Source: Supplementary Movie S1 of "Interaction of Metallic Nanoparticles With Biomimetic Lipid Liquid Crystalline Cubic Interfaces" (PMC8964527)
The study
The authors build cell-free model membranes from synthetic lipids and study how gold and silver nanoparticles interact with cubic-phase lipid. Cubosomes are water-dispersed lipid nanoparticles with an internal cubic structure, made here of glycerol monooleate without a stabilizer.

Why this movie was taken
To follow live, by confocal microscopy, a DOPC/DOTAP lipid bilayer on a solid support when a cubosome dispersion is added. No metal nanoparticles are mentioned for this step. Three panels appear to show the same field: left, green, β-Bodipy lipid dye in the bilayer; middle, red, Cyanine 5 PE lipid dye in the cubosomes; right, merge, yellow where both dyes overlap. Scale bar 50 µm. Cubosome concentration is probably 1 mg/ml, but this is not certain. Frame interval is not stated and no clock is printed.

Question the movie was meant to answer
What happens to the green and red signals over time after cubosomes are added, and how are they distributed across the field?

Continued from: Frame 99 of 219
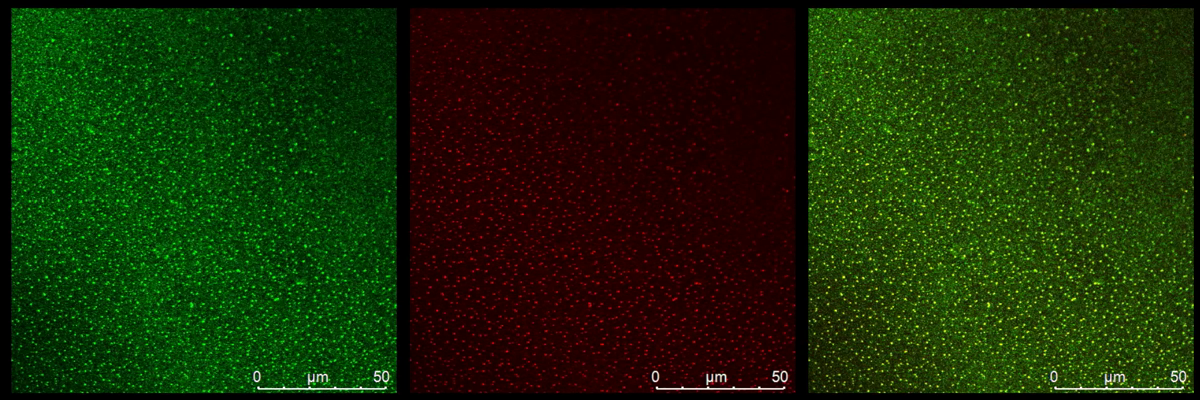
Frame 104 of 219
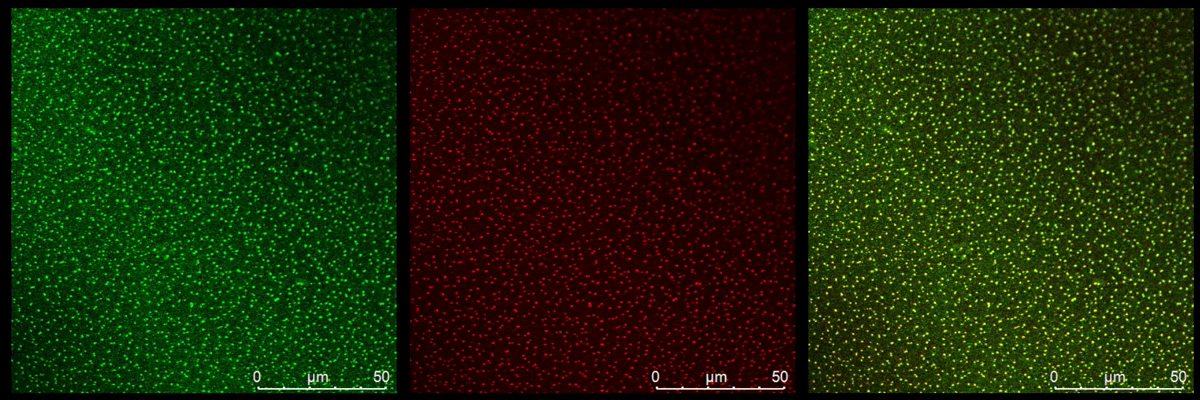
Mixed sites of cubosome and bilayer lipid now extend across essentially the whole membrane, including the dim corner beyond the paired deposits, where Cyanine 5 PE points emerge weakly. The gain comes in one new scan, and over the interval sites mostly brighten where they stand. There are about eight per 100 square micrometres, with nearest neighbours typically 2.4 micrometres apart.

The sites are more evenly spaced than random points of the same density and image blur would be, whereas the first hundred points lay as chance would place them. Particles docking one by one can explain those early points but not this array. More likely the membrane, loaded with glycerol monooleate, separated into regularly spaced mixed-lipid buds or droplets, each draining its surroundings and so preventing new ones close by. That is a guess.

Two signals support draining: β-Bodipy falls steeply between sites while it rises within them, and the Cyanine 5 PE haze has stopped rising although the sites still gain it, as if the membrane between were saturated. Weak β-Bodipy persists there, and no clear hole opens.

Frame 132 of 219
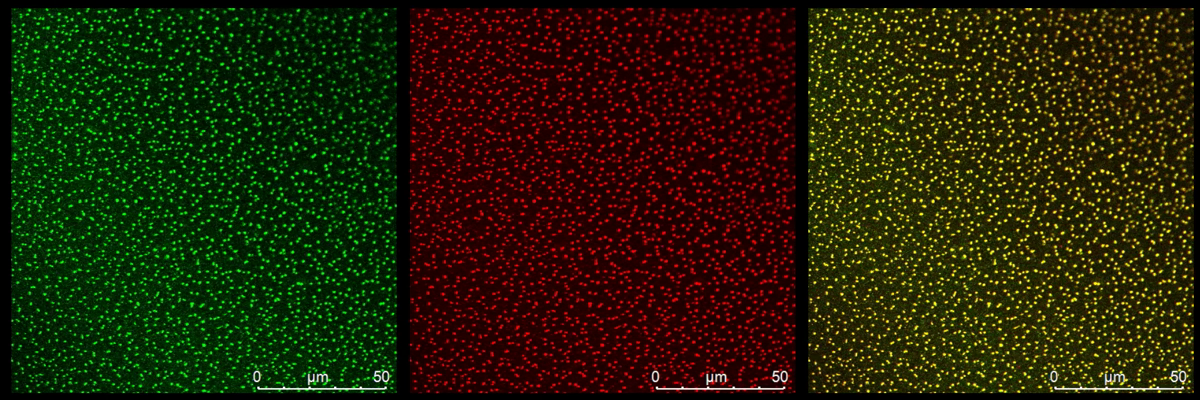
The mixed-lipid sites are now growing in place rather than multiplying. Their number peaks early in the interval and then slips slightly, while the same points brighten scan by scan without moving and broaden only a little. New sites emerge mainly as faint points, and a few dozen weak sites disappear or blend with brighter neighbours, so some exchange between sites is already under way.

Cubosome lipid gains on bilayer lipid: Cyanine 5 PE at the sites rises by about four fifths but β-Bodipy by only about a fifth, and the imbalance becomes greatest in the dim corner beyond the paired deposits. The Cyanine 5 PE haze between sites meanwhile stays level. Lipid still arriving from the liquid is therefore passed into the sites rather than kept in the membrane between them, as expected of a saturated layer, whether cubosomes fuse directly onto sites or their lipid flows in through the bilayer.

Between sites β-Bodipy falls by about a third, consistent with continued draining, though bleaching or focus may contribute. Faint signal remains, so complete stripping is not shown.

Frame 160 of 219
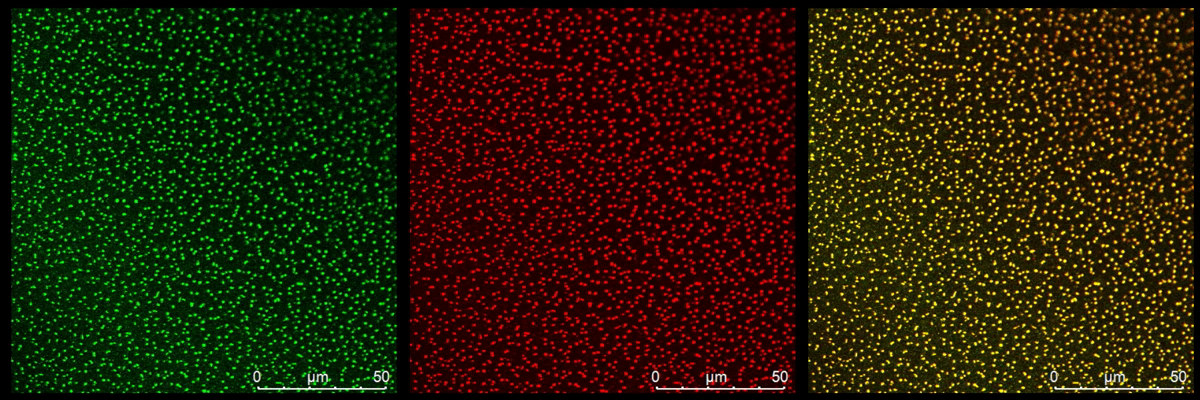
The mixed-lipid sites continue to enrich in cubosome lipid, while their layout has nearly settled. Cyanine 5 PE rises and broadens modestly at the sites, β-Bodipy there hardly changes, and the merge shifts further toward Cyanine 5 PE, most in the dim corner beyond the paired deposits. Sites keep their places, so they are probably anchored to the membrane or support.

The array is also coarsening slightly. About three per cent of the sites, mostly faint ones beside brighter neighbours, fade out or blend into them, and fewer new ones replace them. Lipid passing from small sites to larger ones would do this, although some close pairs may simply swell until they can no longer be resolved.

Between sites β-Bodipy fades by about another fifth while Cyanine 5 PE stays level. Selective loss of one dye there argues against a focus shift alone and fits draining or bleaching of bilayer lipid. The sites gain too little β-Bodipy to account for all that disappears, so bleaching, quenching or lipid moving out of the focal plane probably adds to the loss. No clear hole opens.

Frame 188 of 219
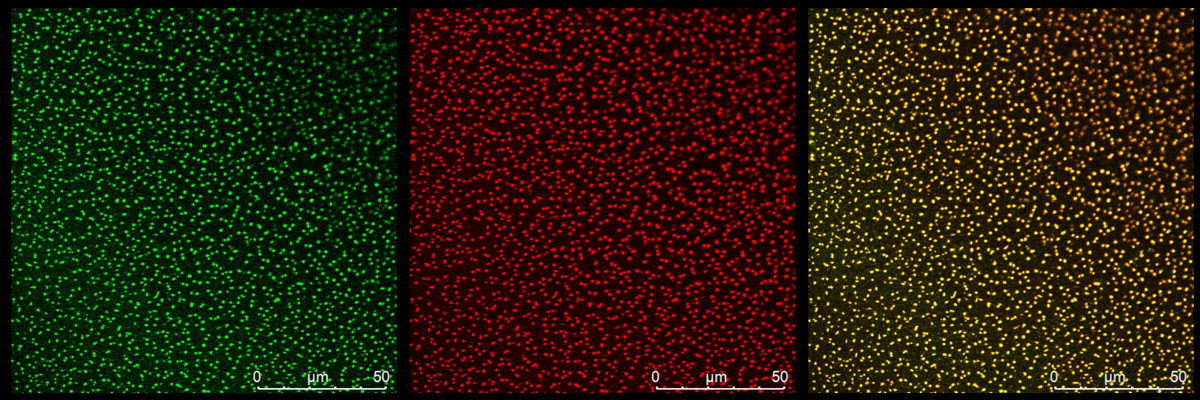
The membrane is settling toward a steady state, in which most visible cubosome lipid and the remaining bilayer lipid sit in fixed mixed sites. Nearly every site keeps its place, and Cyanine 5 PE there brightens and broadens by only a few per cent. Growth is much slower than when the sites formed, perhaps because bilayer lipid, nearby cubosomes or both are running low. Slight coarsening continues: a few more faint sites vanish or blend than appear.

Between sites, β-Bodipy thins a little more, and the Cyanine 5 PE haze, level until now, starts to decline. Both lipids may be draining into sites as supply from the liquid fails, though bleaching could look similar. Weak signal remains, so a thin residual bilayer cannot be ruled out.

A few sites are short rods or closely abutting pairs that do not round up. Some began as separate neighbours that grew into contact. Fluid droplets that merged would normally relax quickly; pinning to the support or the stiffness of a cubic-like phase could hold them, but touching, unfused neighbours would look the same.

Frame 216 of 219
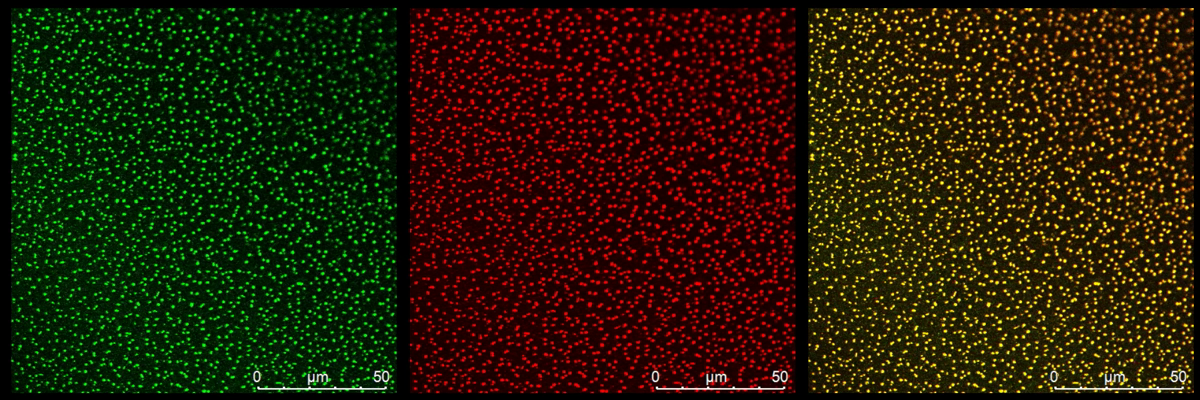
The membrane has essentially reached a plateau: bilayer and cubosome lipid remain together in the same fixed sites. Over several new scans the sites neither brighten nor dim in either dye, their number stays near 1,600, and the short rods and close pairs still do not round up. The β-Bodipy signal between sites no longer falls measurably; only the Cyanine 5 PE haze there declines slightly.

Small sites persist beside larger ones, and disappearances are now too few to separate from detection noise, so the earlier coarsening has slowed almost to a stop. This could be a true balance or an arrested state, with pinned sites exchanging lipid too slowly to see; without a clock, the pause may also be short.

Residual β-Bodipy haze is strongest where sites are smaller and weakest toward the dim corner, where they look broader. Lipid collection may be less complete there, but the tilted focus and original brightness gradient could produce the same pattern. Residual bilayer therefore remains possible, and the dyes' overlap supports mixing without proving fusion.

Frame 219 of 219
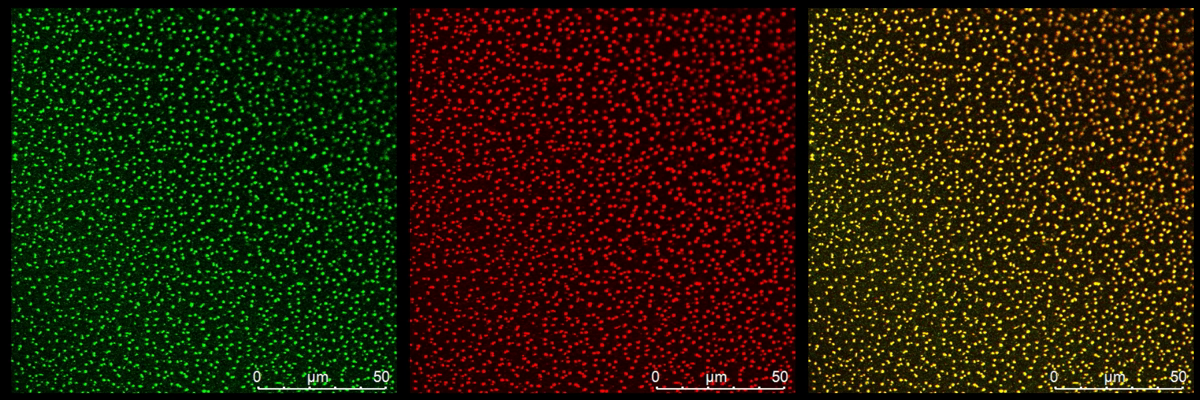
The membrane was not imaged again in these last frames: they repeat the scan of the last note, so they add nothing about whether the plateau is a true equilibrium. Bilayer and cubosome lipid remain together in the same fixed sites.

Across the movie, a continuous β-Bodipy layer without detectable cubosome lipid became an array of micrometre-spaced sites carrying both dyes. Cyanine 5 PE came first as a haze that increasingly matched the bilayer's own brightness, with sparse, randomly placed points; then, within a few scans, evenly spaced sites appeared nearly everywhere. From then on the Cyanine 5 PE haze stopped rising while the sites kept gaining, and β-Bodipy drained from between them. The likeliest reading is that cubosome lipid entered the bilayer until it was saturated, and the mixed membrane then reorganized into sites that took up what followed. Total visible β-Bodipy also fell by more than half, so bleaching, quenching or movement out of focus accompanied the collection. The dyes cannot show whether the sites are cubic inside, whether glycerol monooleate travelled with Cyanine 5 PE, or whether a thin bilayer still links them.

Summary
This cell-free system pairs a supported DOPC/DOTAP bilayer, reported by β-Bodipy, with glycerol monooleate cubosomes carrying Cyanine 5 PE. DOTAP's positive charge probably attracts the cubosomes, and without a stabilizer their lipid can contact the membrane directly. No clock is printed, and each scan is held for about four to five frames (frames 1–33 are a single scan), so times are frame numbers. Through frame 64 the bilayer stayed continuous, with anchored lipid deposits and no Cyanine 5 PE. From frame 65 cubosome lipid appeared as a haze that came to follow the bilayer's own brightness, so it was probably entering the membrane; discrete points carrying both dyes followed from frame 74. Between frames 87 and 104 the points rose from about a hundred to some 1,700 evenly spaced mixed sites, β-Bodipy weakened between them, and the deposits faded while taking up Cyanine 5 PE. The sites then gained cubosome lipid in place and levelled off from about frame 188. The bilayer was therefore probably loaded with cubosome lipid by exchange or fusion and then reorganized, not merely coated.

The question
The movie answers this clearly for distribution and partly for mechanism and timing. β-Bodipy begins as a continuous layer (frames 1–64), dims as Cyanine 5 PE arrives (69–87), then gathers into points and falls steeply between them (92–160). Cyanine 5 PE rises from background to haze (65–73), sparse points (74–82), then points across nearly the whole membrane (96–104), weakest in the dim corner beyond the paired deposits. Its haze between points stops rising around frame 95–103, while the sites gain until about 170. About 98 per cent of sites end with both dyes, with nearest neighbours typically 2.4 micrometres apart. In other work too, bilayers become saturated with cubosome lipid, and bilayer dye collects in the attached cubosome material (PMC6776645). Overlap supports mixing but does not prove fusion; total visible β-Bodipy falls by more than half, so bleaching, quenching or focus also act, and amounts and rates stay uncertain.

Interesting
First, the haze precedes the array and levels off as it forms (65–103). The bilayer may dissolve cubosome lipid up to a limit, beyond which mixed lipid separates into sites. In the study's other recording the haze follows the bilayer's pattern, including a sharp edge, before sites appear. Confidence is moderate; test with photobleaching recovery in the haze and by varying cubosome dose.

Second, the first hundred points lie at random (83–87), but the final array is more even than a random pattern of the same density and blur. Docking may give way to collective reorganization in which each site drains its surroundings. I am fairly sure of the spacing, unsure of the cause; vary DOTAP content and support.

Third, a few per cent of faint sites fade out or blend into brighter neighbours (104–188), yet short rods and close pairs never round up. Lipid may pass slowly between sites whose shape is held by pinning or a stiff phase. Confidence is low to moderate, given limited resolution; test with higher magnification, focus-locked stacks and surface-sensitive X-ray scattering for cubic order.

